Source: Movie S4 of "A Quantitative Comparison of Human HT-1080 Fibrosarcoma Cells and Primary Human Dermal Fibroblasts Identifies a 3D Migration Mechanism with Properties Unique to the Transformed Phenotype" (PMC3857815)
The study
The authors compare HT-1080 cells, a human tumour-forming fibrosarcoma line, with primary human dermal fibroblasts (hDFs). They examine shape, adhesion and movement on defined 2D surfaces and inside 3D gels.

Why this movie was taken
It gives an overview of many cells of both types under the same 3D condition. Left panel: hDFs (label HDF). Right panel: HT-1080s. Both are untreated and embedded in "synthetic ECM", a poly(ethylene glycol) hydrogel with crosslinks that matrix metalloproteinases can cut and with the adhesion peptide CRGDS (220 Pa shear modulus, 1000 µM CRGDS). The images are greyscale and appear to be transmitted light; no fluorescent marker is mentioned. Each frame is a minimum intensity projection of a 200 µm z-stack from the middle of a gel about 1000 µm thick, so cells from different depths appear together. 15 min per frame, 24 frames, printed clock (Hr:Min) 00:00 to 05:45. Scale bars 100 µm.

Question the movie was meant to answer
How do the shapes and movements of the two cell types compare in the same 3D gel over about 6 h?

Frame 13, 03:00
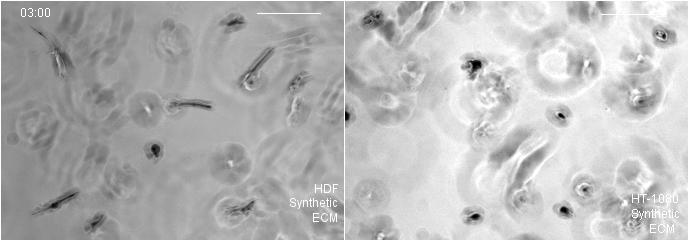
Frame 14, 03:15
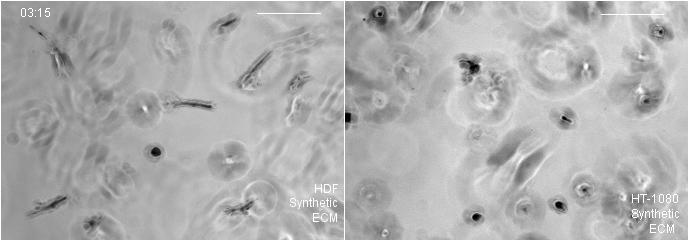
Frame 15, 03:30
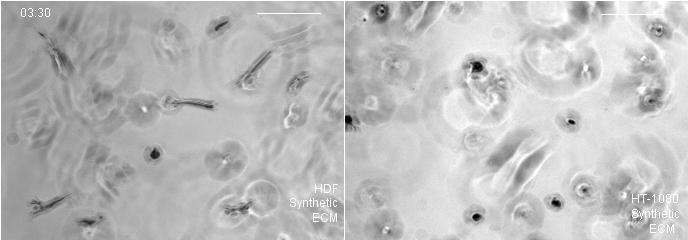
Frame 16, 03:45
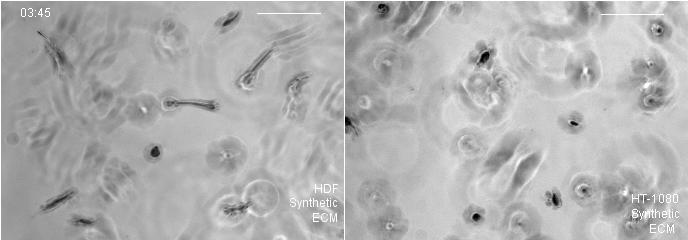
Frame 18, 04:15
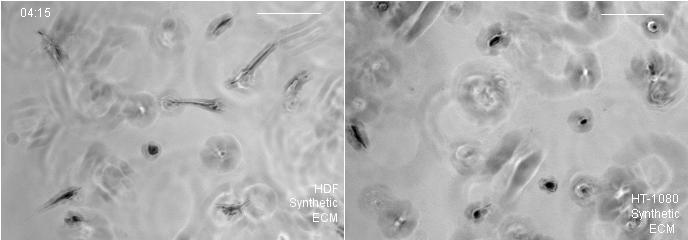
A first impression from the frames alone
An HT-1080 reverses and retraces its own path, faster on the return than on the way out. The dense body goes down and left for about 3 h (roughly 120 µm), stalls at 03:15-03:30, then runs back up and right along nearly the same projected line and past its starting place by 05:00. The last return steps (about 25-37 µm per 15 min) are larger than any outward step (at most about 19 µm). Cells in fine-mesh degradable gels normally need to cut crosslinks to advance, so a faster return would be expected if the outward trip left an open or softened channel. The channel itself is not visible; depth motion or a chance reversal remain possible.

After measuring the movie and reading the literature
Tumour cell turns round and retraces its path
In this movie one tumour cell crawled about 120 µm through a dense gel, paused, and came back along almost the same line, seen from above, in about half the time; whether it reused a tunnel it had cut was not tested.

The test that would settle the mechanism, depth-resolved tracking with protease inhibition after the turn, cannot be run on these projections. What follows concerns one cell.

HT-1080 cells in this gel are thought to advance only by cutting crosslinks, because the mesh is tens of nanometres wide. A cell that goes out and comes back is therefore a natural hint as to whether the gel keeps a usable track.

The reported event is there. The dark cell near the top travels down and left for 3.25 h, net 121 µm, with a mean step of 9.6 µm per 15 min and a maximum of 17.8 µm. It becomes lobed and stalls, then runs back. Its return positions lie 0.7-4.8 µm from the outward line, and about the same distance takes 1.5 h. Drift does not explain this, and the shape stays continuous in the fast frames.

The speed claim needs narrowing. Leaving out slow phases, speeds are similar on the way out (14.1 µm per step, frames 3-8) and back (16.4, frames 15-18; steps). The excess is three steps, 25, 38 and 26 µm, and the last lies beyond the frame-1 position. They are unusual: the only ones of 25 µm or more among 96 unambiguous steps in this panel, against 0 of 42 in S1 control and 1 of 188 in S15. That filter under-samples fast cells.

The scan found 2 reversals in 120 track fragments from four untreated panels. The second, in S1 control, is a small cell that moves about 38 µm, rests for 30-45 min and returns within about 6 µm of its outward positions and past its start. Its mean step is higher on the return (13.8 against 9.5 µm), its peak hardly so (22.4 against 21.2). Two cells cannot establish a rule. Inhibitor-treated cells barely move, which says proteolysis is needed but nothing about reuse.

The overlap makes guidance by an existing track plausible, about even odds. That the track caused the extra speed is less likely (about 20%) than a burst after re-polarising. Depth movement and an encounter with an out-of-focus neighbour remain open.

In the passages and two figures read, the paper gives averages only; this cell's directionality of 0.13 is far below its mean of 0.7. Retracing in collagen is already named and called rare, and faster movement along engineered paths is established. What is new is one measured example in a synthetic gel.

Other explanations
For the extra speed: 1. Ordinary fluctuation or burst after re-polarising (about 50%). For: similar sustained speed before frame 18, fast movement beyond the known track, equal peaks in the S1 cell. Against: steps of 25-38 µm are otherwise nearly absent among unambiguous steps. 2. More depth movement on the way out, hiding outward speed (about 20%). For: minimum projection; dark-core size changes. Against: same projected bend on both trips. 3. Identity swap or linking error (about 10%). Against: one dark core of continuous shape. 4. Softened or open track (about 20%), see best explanation. For the turn itself: contact with another cell is possible, since an out-of-focus body lies beside it in projection in frames 12-16, but the different focus means contact is not shown. Drift is rejected.

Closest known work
Nearest opened: PMC4589685 (Fraley 2015; passages): in 3D collagen, cancer cells go on into the matrix, 'rarely retracing the void tracks they leave behind', over 16 h. Same: retracing is named and called rare. Differs: fibrous collagen, no speed comparison in the passages read. What is left as new: one measured example in a nanoporous MMP-cleavable PEG gel. PMC10980809 (passages): cites laser-cut and microfabricated tracks, where migration along preformed paths is faster. Same: predicted gain. Differs: engineered paths, not a cell's own. PMC3857815 (source): mentions tracks, no example. PMC6237354 (passages): simulation with a 20% reversal chance and softening where cells have passed. PMC8956187 (one passage; abstract in search): HT-1080 self-reinforcing guidance through fibre alignment, which a PEG gel lacks. PMC9110550, PMC10729874, PMC10753497: abstracts only, not opened; collagen channels, microtracks, clefts. Earlier PEG-gel migration papers were searched for but not found in the open collection.

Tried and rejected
First tracking script failed on the scale-bar threshold, rerun. The bright-dot template is not a drift reference (low correlation, reaches its search limit). The automated tracker makes linking errors and picks up text labels, so its speed tail was not used; unambiguous nearest-neighbour steps were used, though they are few and under-sample fast cells. Its reversal detector recovered the S4 case (positive control, with the outward part truncated) and one S1 cell, checked by eye with manual seeds. The S4 six-step speed ratio (18 overlapping windows) includes the target cell and was not used. A possible S15 back-and-forth was mainly stretching and an off-line turn.

